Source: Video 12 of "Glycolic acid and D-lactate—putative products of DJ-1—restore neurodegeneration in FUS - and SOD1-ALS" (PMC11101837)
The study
The authors grow spinal motor neurons from human iPSCs of ALS patients and controls in microfluidic chambers, where axons pass through 900 µm microchannels. They film organelles in the axons and test compounds on them.

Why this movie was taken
It tests riluzole, a standard ALS drug, given at 10 µM at both chamber sites throughout the 21 days of maturation before imaging. Lysotracker Red marks lysosomes, shown in a "cyan hot" colour table (false colour for intensity). Rows, top to bottom: Ctrl Mock, Ctrl + Riluzole, FUS Mock, FUS + Riluzole, SOD1 Mock, SOD1 + Riluzole. According to the matching figure, the lines are Ctrl1 (healthy donor), FUS-eGFP P525L and SOD1 D90A. Left column: distal channel end (near the exit); right column: proximal end (near the cell-body side). Each panel is one microchannel, typically holding a bundle of 5–20 axons. Printed clock 0.0 to 119.4 s, 200 frames, about 0.6 s apart. Scale bar 10 µm.

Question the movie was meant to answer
How do lysosomes move at the distal and proximal ends in each line, and does riluzole change this?

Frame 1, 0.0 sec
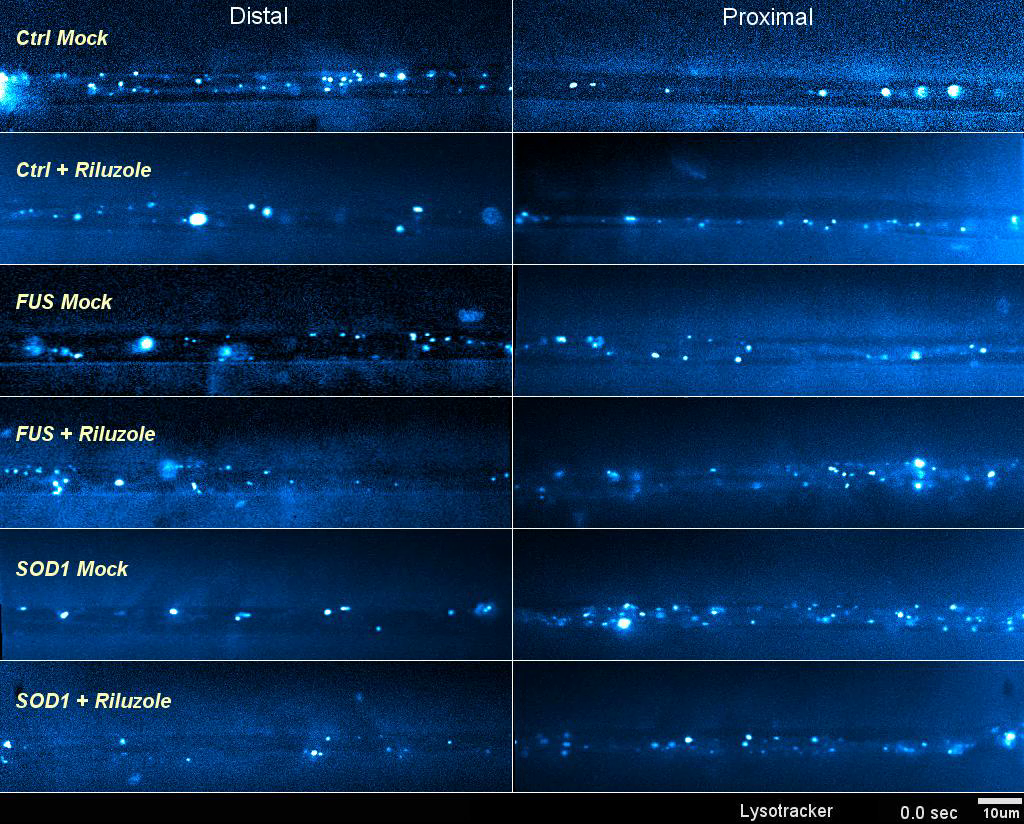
Each channel holds a bundle of motor axons that carry lysosomes along parallel microtubules. Lysotracker accumulates in acidic compartments, so the puncta are lysosomes, probably together with acidified late endosomes and autolysosomes. In axons generally, microtubule plus ends point away from the cell body; kinesins carry these organelles outward and dynein brings them back, delivering degradative cargo to the soma. The FUS mutation disrupts the protein's nuclear import signal, whereas SOD1 D90A alters a cytosolic enzyme, so the two could impair transport by different routes. Riluzole dampens sodium currents and glutamate release. As it was present for 21 days, the movie tests its chronic effect on transport, not an acute response.

At the start, every channel contains acidified organelles, so all lines and treatments keep some lysosomes at both ends. Untreated control axons carry many small puncta distally, in roughly two files, but few proximally, where several are large and round, perhaps swollen or clustered lysosomes or out-of-focus ones. Untreated SOD1 axons show the reverse: sparse distally, crowded proximally. FUS axons hold small puncta and larger bodies at both ends. Axon number varies between channels, so these counts alone cannot establish a disease or drug effect, and one frame cannot tell moving lysosomes from stalled ones.

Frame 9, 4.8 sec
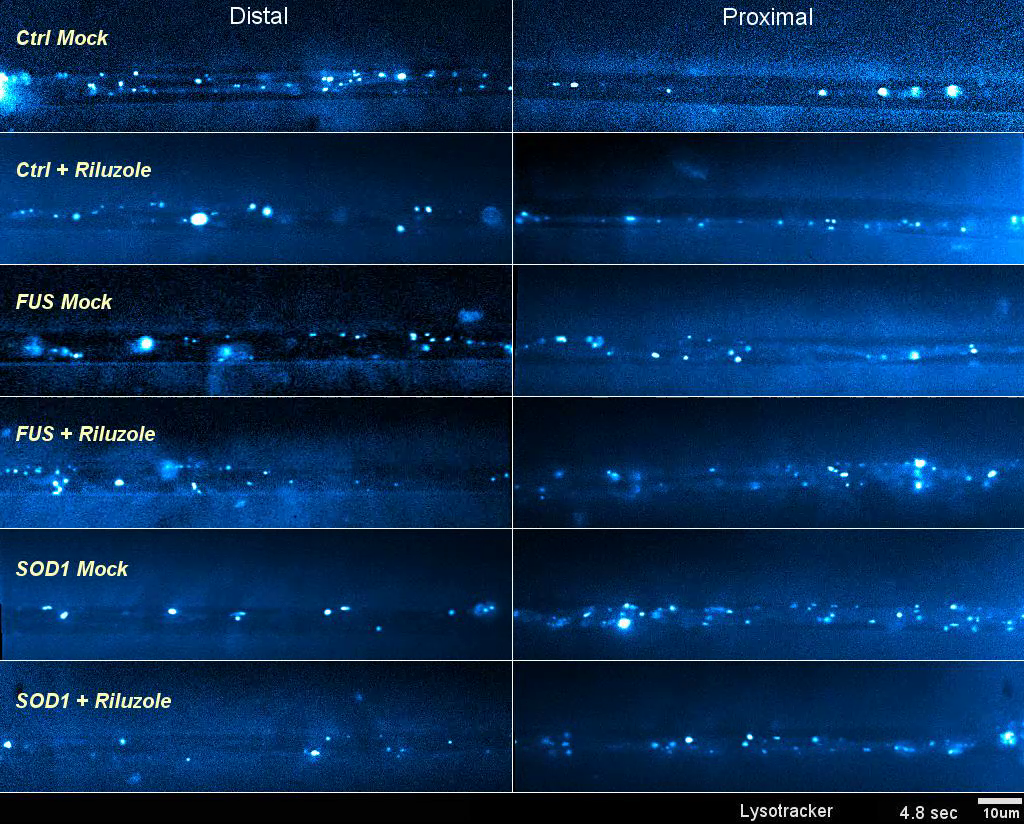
Motors are already at work in several channels, although most lysosomes stay put over these five seconds. In the proximal untreated control, the smaller of two neighbouring lysosomes runs past a nearly stationary one, covering 8-9 µm at about 1.8 µm/s. That speed is within the range of motor-driven transport and much too fast for diffusion. The run points away from the soma if the panels follow the orientation used in earlier work with these chambers (PMC6233479), so kinesin is the likely driver.

Riluzole-treated axons carry cargo too. In proximal FUS axons, one lysosome runs about 6 µm outward into a small cluster; in proximal control axons, another covers about 6 µm somaward to reach a resting neighbour. In treated control distal axons, one lysosome separates from another by about 2.5 µm, and in the sparse untreated SOD1 distal axons one advances 5-6 µm. Proximal untreated SOD1 axons are crowded, yet two lysosomes can be followed as they approach each other.

FUS distal axons barely change, with or without riluzole, and their large bodies hold position, perhaps docked, engaged by opposing motors or too bulky to pass. Five seconds cannot separate stalled from pausing organelles.

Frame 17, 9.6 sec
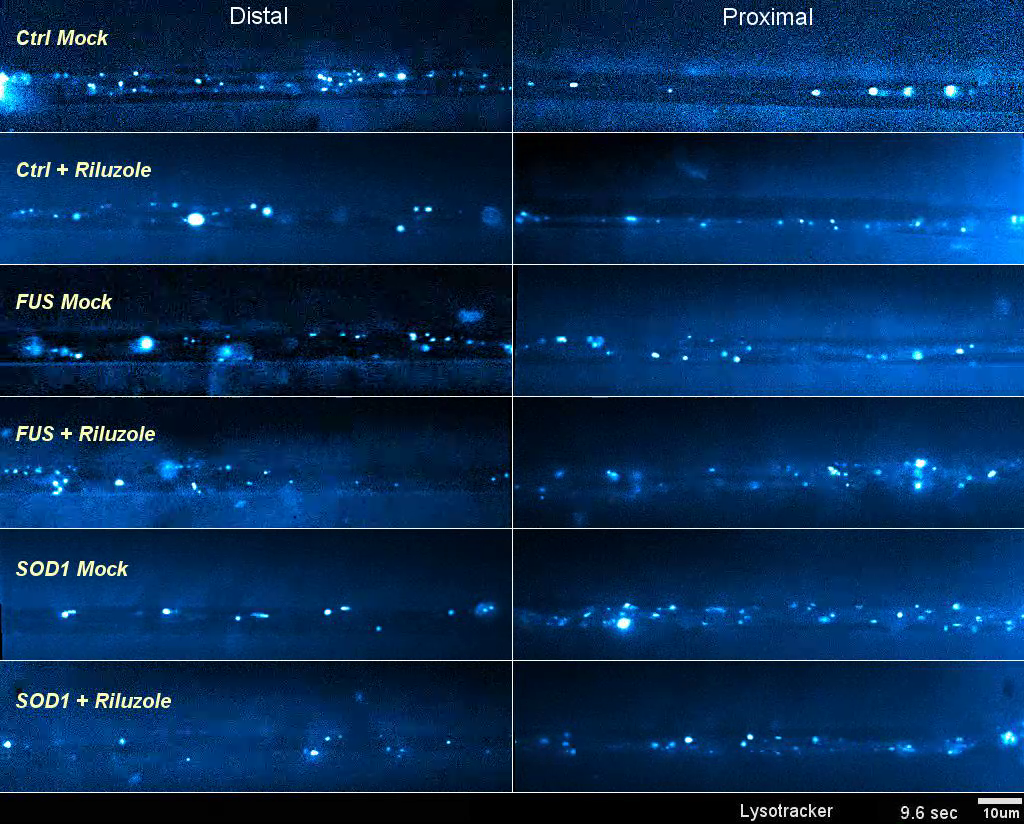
One lysosome can reverse direction within seconds, so the same organelle probably carries both kinesin and dynein. In riluzole-treated proximal control axons, the lysosome that had just run somaward turns and travels about 7 µm back outward at roughly 1.5 µm/s, slipping past a dim resting one. Treated axons thus switch motors normally enough to shuttle cargo, and in treated proximal FUS axons another lysosome runs 6-7 µm outward.

Untreated SOD1 distal axons also support transport despite holding few organelles. One lysosome closes on a nearly stationary neighbour until the two overlap, and another leaves its neighbour by about 4-5 µm, both somaward if the panels follow the channel layout. Overlap need not mean fusion: the organelles may lie in different axons.

In proximal untreated controls, the small runner goes on outward for about 6 µm at 1.2 µm/s. Several large lysosomes creep 1-2 µm the same way while others stay put, which argues against stage drift. Size alone therefore need not stall a lysosome, which weakens bulk as the explanation for the still FUS bodies.

FUS distal axons remain almost static with or without riluzole, but a proximal untreated FUS lysosome moves about 3 µm outward.

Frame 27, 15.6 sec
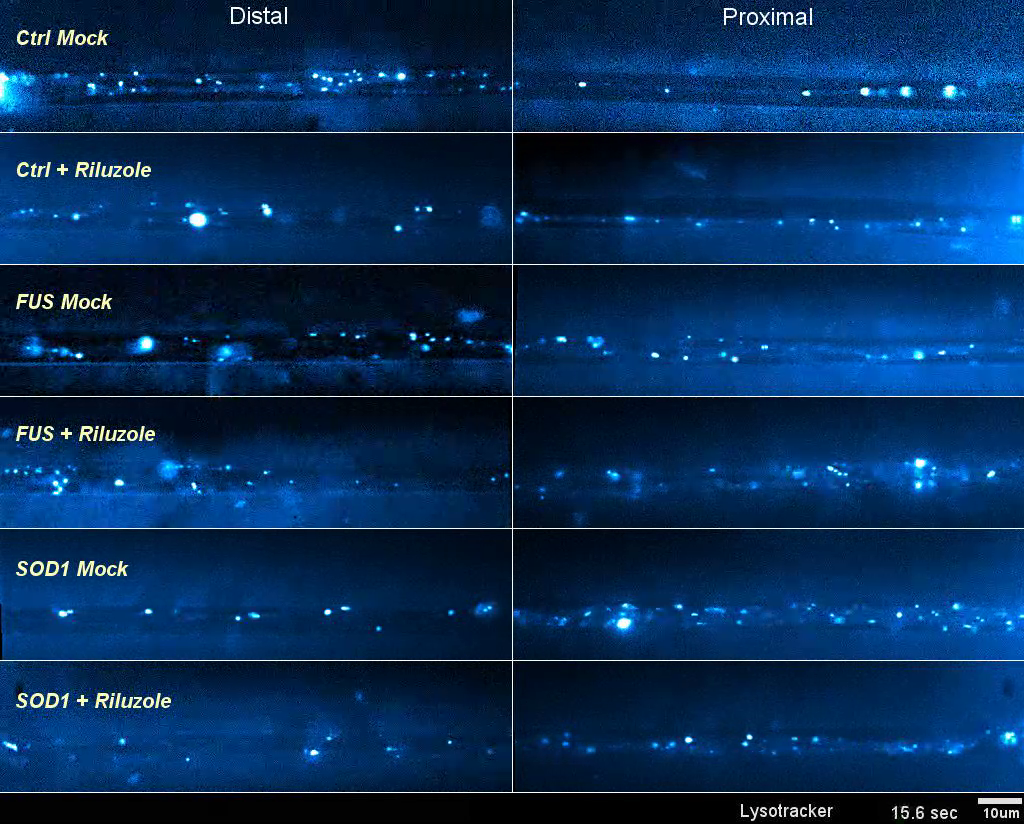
Transport in these axons is visibly bidirectional, and crowded proximal SOD1 axons take part: one lysosome there runs about 9 µm somaward at roughly 1.5 µm/s, probably driven by dynein if the panels follow the channel layout. In untreated SOD1 distal axons, one moves about 4 µm outward, faster at first and then slowing, so these axons support both directions. In proximal untreated controls, one lysosome creeps about 2 µm outward at roughly 0.4 µm/s, while another rests and then shifts about 2 µm the opposite way. Such pausing is probably motors detaching or opposing one another, so a still lysosome is not necessarily disabled.

Riluzole-treated axons also carry cargo. In proximal FUS axons, the lysosome that had run into a small cluster emerges on its outward side, looking blurred as if out of focus, and continues about 8 µm at 1.4 µm/s; the short string it leaves behind was there before it arrived, so this is passage rather than dispersal. In control distal axons, a small lysosome closes 2-3 µm on a larger one, and the two touch without clear fusion.

FUS distal axons stay nearly static with or without riluzole, so the drug shows no evident rescue there.

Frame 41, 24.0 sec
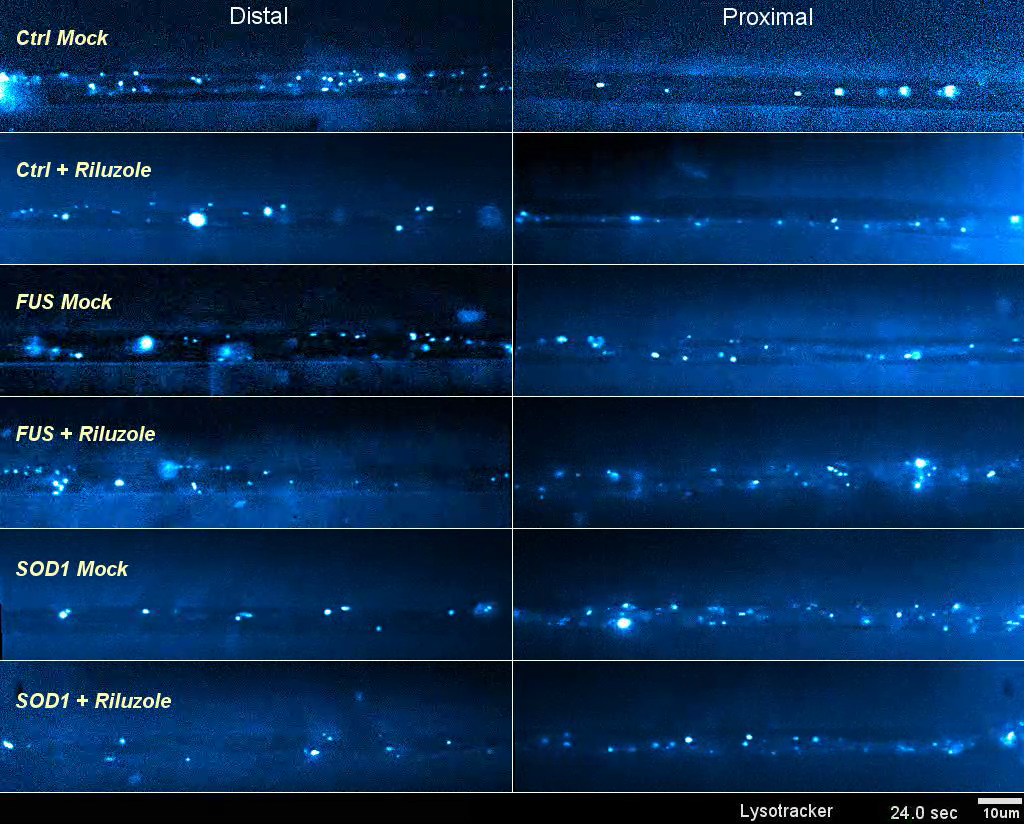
A single lysosome now travels far along riluzole-treated SOD1 distal axons: it appears near the channel exit at about 18 s and runs 17 µm somaward at nearly 3 µm/s. That is fast and processive, fitting dynein if the panels follow the channel layout, so chronic riluzole does not prevent rapid return transport from distal SOD1 axons. Untreated proximal SOD1 axons carry their own runner another 11 µm somaward.

Kinesin and dynein are probably both at work within one bundle. In proximal untreated control axons, a large lysosome steps about 6 µm outward (roughly 0.7 µm/s, with pauses) while a smaller one travels about 4 µm somaward. Others beside them stay put, so neither drift nor fluid flow explains this.

In treated control distal axons, the small lysosome that had met a larger one slips past and leaves it by about 3.5 µm, so that contact was passage, not fusion; another moves about 2.5 µm outward. In proximal untreated FUS axons, the lysosome moving outward since the start covers a further 8 µm and passes over a larger resting one. Untreated SOD1 distal axons mostly pause.

FUS distal lysosomes stay nearly still with or without riluzole, apart from one untreated punctum that shifts about 2 µm.

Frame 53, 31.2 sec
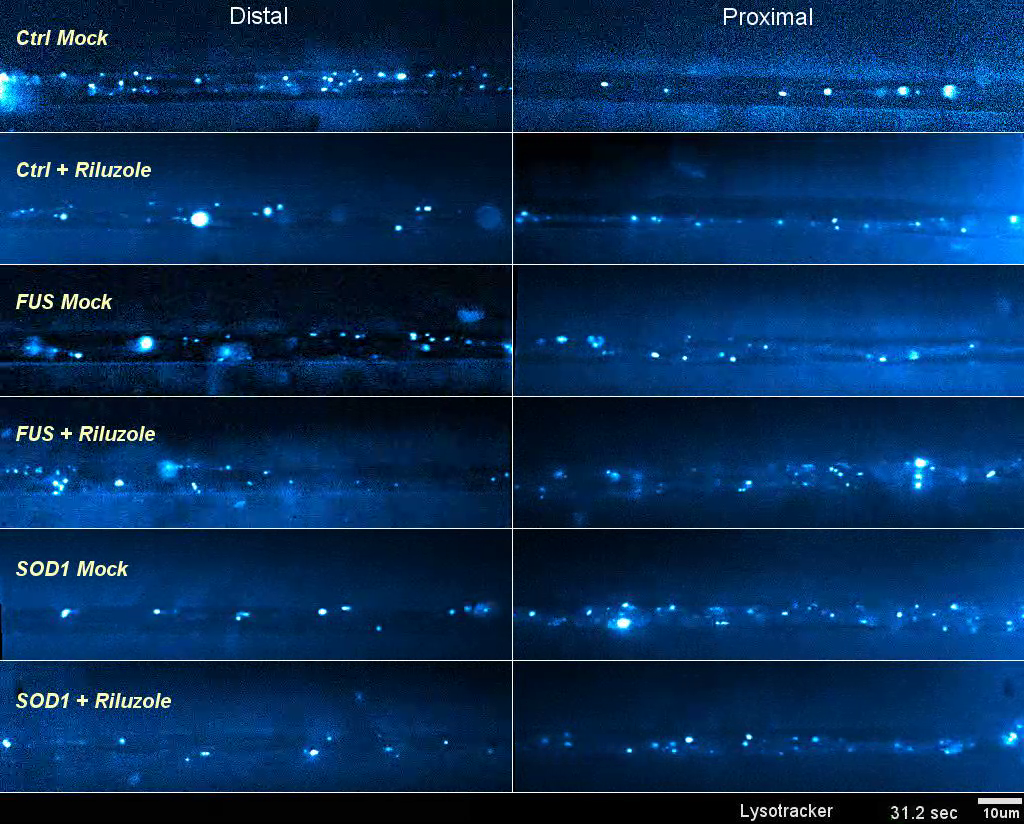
Riluzole-treated SOD1 distal axons keep carrying the same lysosome somaward, about 22 µm at 3 µm/s, past a resting one without stopping. A run this long and even is a motor on a continuous track, probably dynein if the panels follow the channel layout.

In proximal untreated FUS axons, the lysosome that had overlapped a larger, nearly stationary one draws clear and continues about 6 µm outward at a steady 0.8 µm/s, probably by kinesin. FUS distal organelles scarcely move, with or without riluzole. Motors therefore function in FUS axons, and any impairment looks local, perhaps from distal microtubules or motor recruitment rather than general motor failure. Untreated control distal axons show the difference: one lysosome runs about 11 µm outward at 1.6 µm/s through a field of resting ones.

Treated proximal control axons release one lysosome from a tight cluster, 4-5 µm somaward, and in treated proximal FUS axons one leaves the short string by about 4 µm outward. In untreated proximal controls, two lysosomes continue outward by about 3 µm and a small dim one by about 5 µm. Untreated SOD1 distal axons resume transport, one lysosome moving about 2.5 µm somaward. Riluzole has neither visibly blocked transport nor restored it distally in FUS.

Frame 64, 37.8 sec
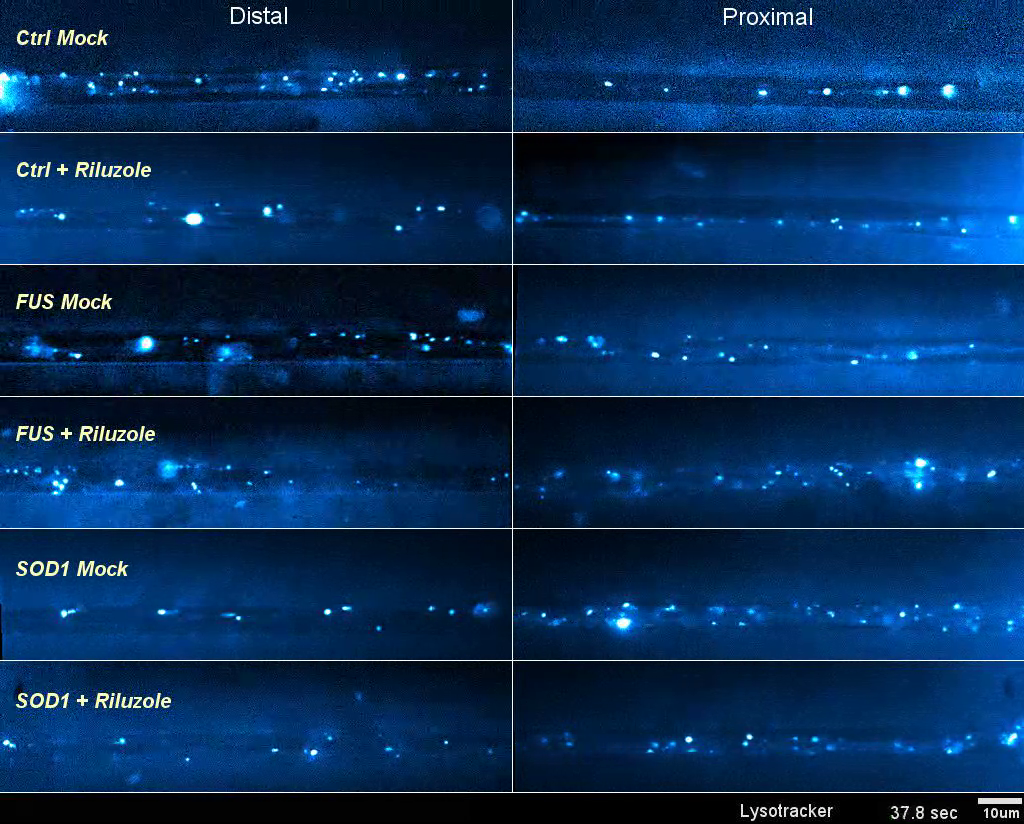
Long runs are under way in several lines at once, with and without riluzole. In treated SOD1 distal axons, the lysosome that set out near the channel exit travels another 16 µm somaward at about 2.4 µm/s, visible at every step. Proximal untreated SOD1 axons carry theirs about 11 µm the same way, so dynein is probably active at both ends in this line if the panels follow the channel layout.

Outward, the proximal untreated FUS lysosome continues about 6.5 µm at a steady 1 µm/s, and treated proximal FUS axons move two lysosomes outward by 6-7 µm each, so kinesin-driven transport in proximal FUS axons persists under the drug. In proximal untreated controls, a small lysosome slips past a large, nearly stationary one, travelling about 7 µm outward, and another covers about 4.5 µm. Passing rather than merging suggests separate tracks or axons.

In treated control distal axons, one lysosome advances about 3 µm somaward, and the largest body shifts about 1.5 µm outward late on, so large size does not prevent movement. Distal FUS lysosomes remain almost still with or without riluzole, sharpening the contrast with the proximal runs and giving no sign of rescue.

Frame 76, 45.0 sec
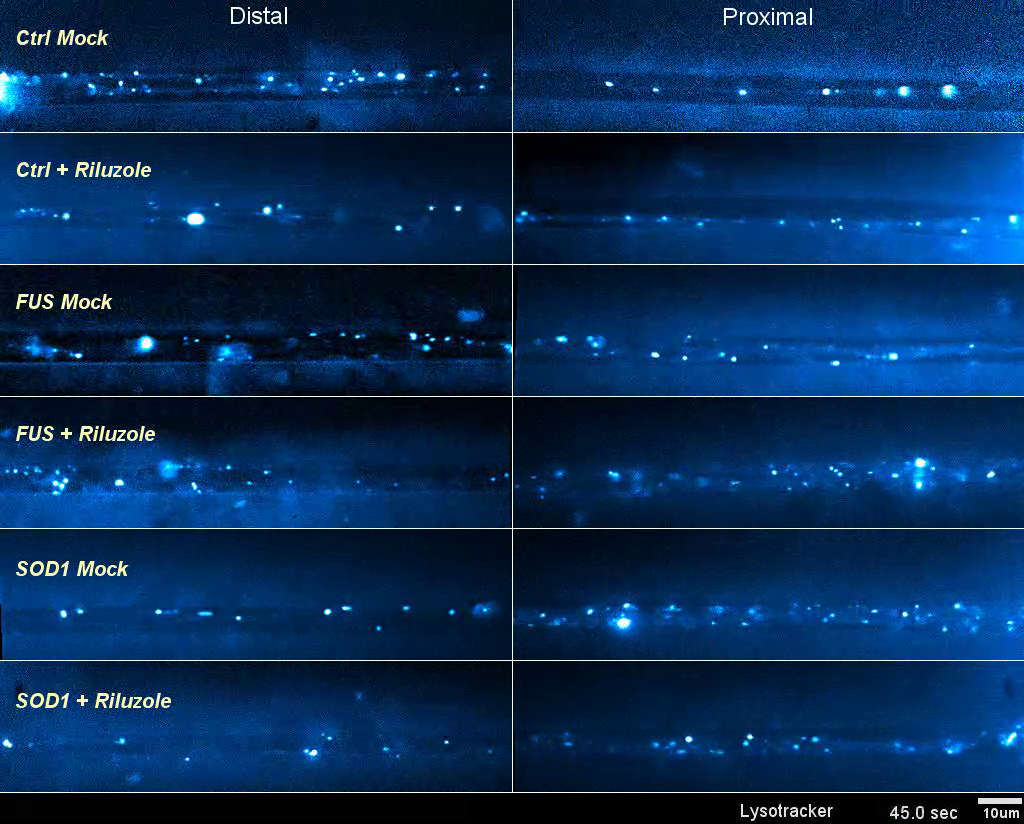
Proximal untreated control axons sustain outward transport: the small lysosome that passed a large one runs about 11 µm further (roughly 1.5 µm/s), closing on the next nearly stationary lysosome. Another advances about 4.5 µm while neighbours rest. If the panels follow the channel layout, kinesin is the probable driver. Treated proximal FUS axons match this, one lysosome covering about 9.5 µm outward at 1.3 µm/s.

In proximal untreated FUS axons, the larger lysosome left behind by the earlier runner waits, then starts outward itself, covering about 4.5 µm at nearly 1 µm/s. Its stillness was therefore a pause, not permanent arrest. The runner continues about 4 µm, more slowly. Distal FUS lysosomes remain nearly still with or without riluzole.

Untreated SOD1 distal axons move two lysosomes outward by 5-6 µm, one looking stretched, perhaps by motor pull or motion blur. Riluzole-treated control distal axons carry several lysosomes somaward, by 3-7 µm. In treated SOD1 distal axons, the long somaward runner slows to about 1.2 µm/s over its next 9 µm and reaches a bright resting lysosome, perhaps because other organelles or a track switch impede it there. Riluzole still permits transport, without visible distal FUS rescue.

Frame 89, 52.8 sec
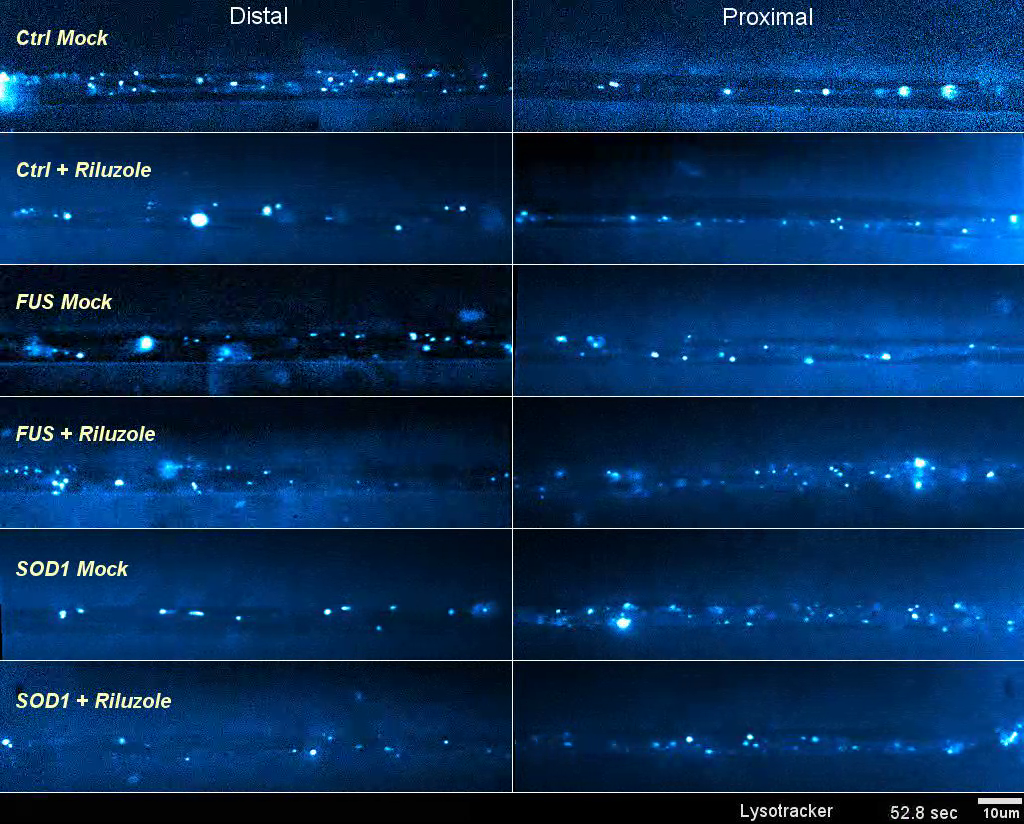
Individual lysosomes now show how one obstacle-rich bundle carries both running and resting cargo. In proximal untreated controls, the small lysosome that reached a nearly stationary one overlaps it for a few seconds, then emerges and runs on to about 6.5 µm beyond it at about 1 µm/s. This second passage again suggests separate tracks or axons. Another covers about 9 µm outward, fastest around 50 s, then overlaps a resting lysosome, where identities blur.

Treated SOD1 distal axons do the same: the long somaward runner passes the bright resting lysosome and its cluster and gains about 10 µm over the interval, while another lysosome separates from that cluster by about 2.5 µm outward. In treated control distal axons, a dim lysosome runs about 7 µm somaward and a brighter one about 3.5 µm. In untreated control distal axons, one covers about 8 µm outward.

In proximal untreated FUS axons, the leading runner continues outward at a steady 0.8 µm/s, while the larger follower parks after about 1.4 µm. Its motors probably engage only intermittently. Distal FUS lysosomes remain nearly still with or without riluzole. Untreated SOD1 distal movement is slower, up to 3 µm. The drug still shows neither a block nor distal FUS rescue.

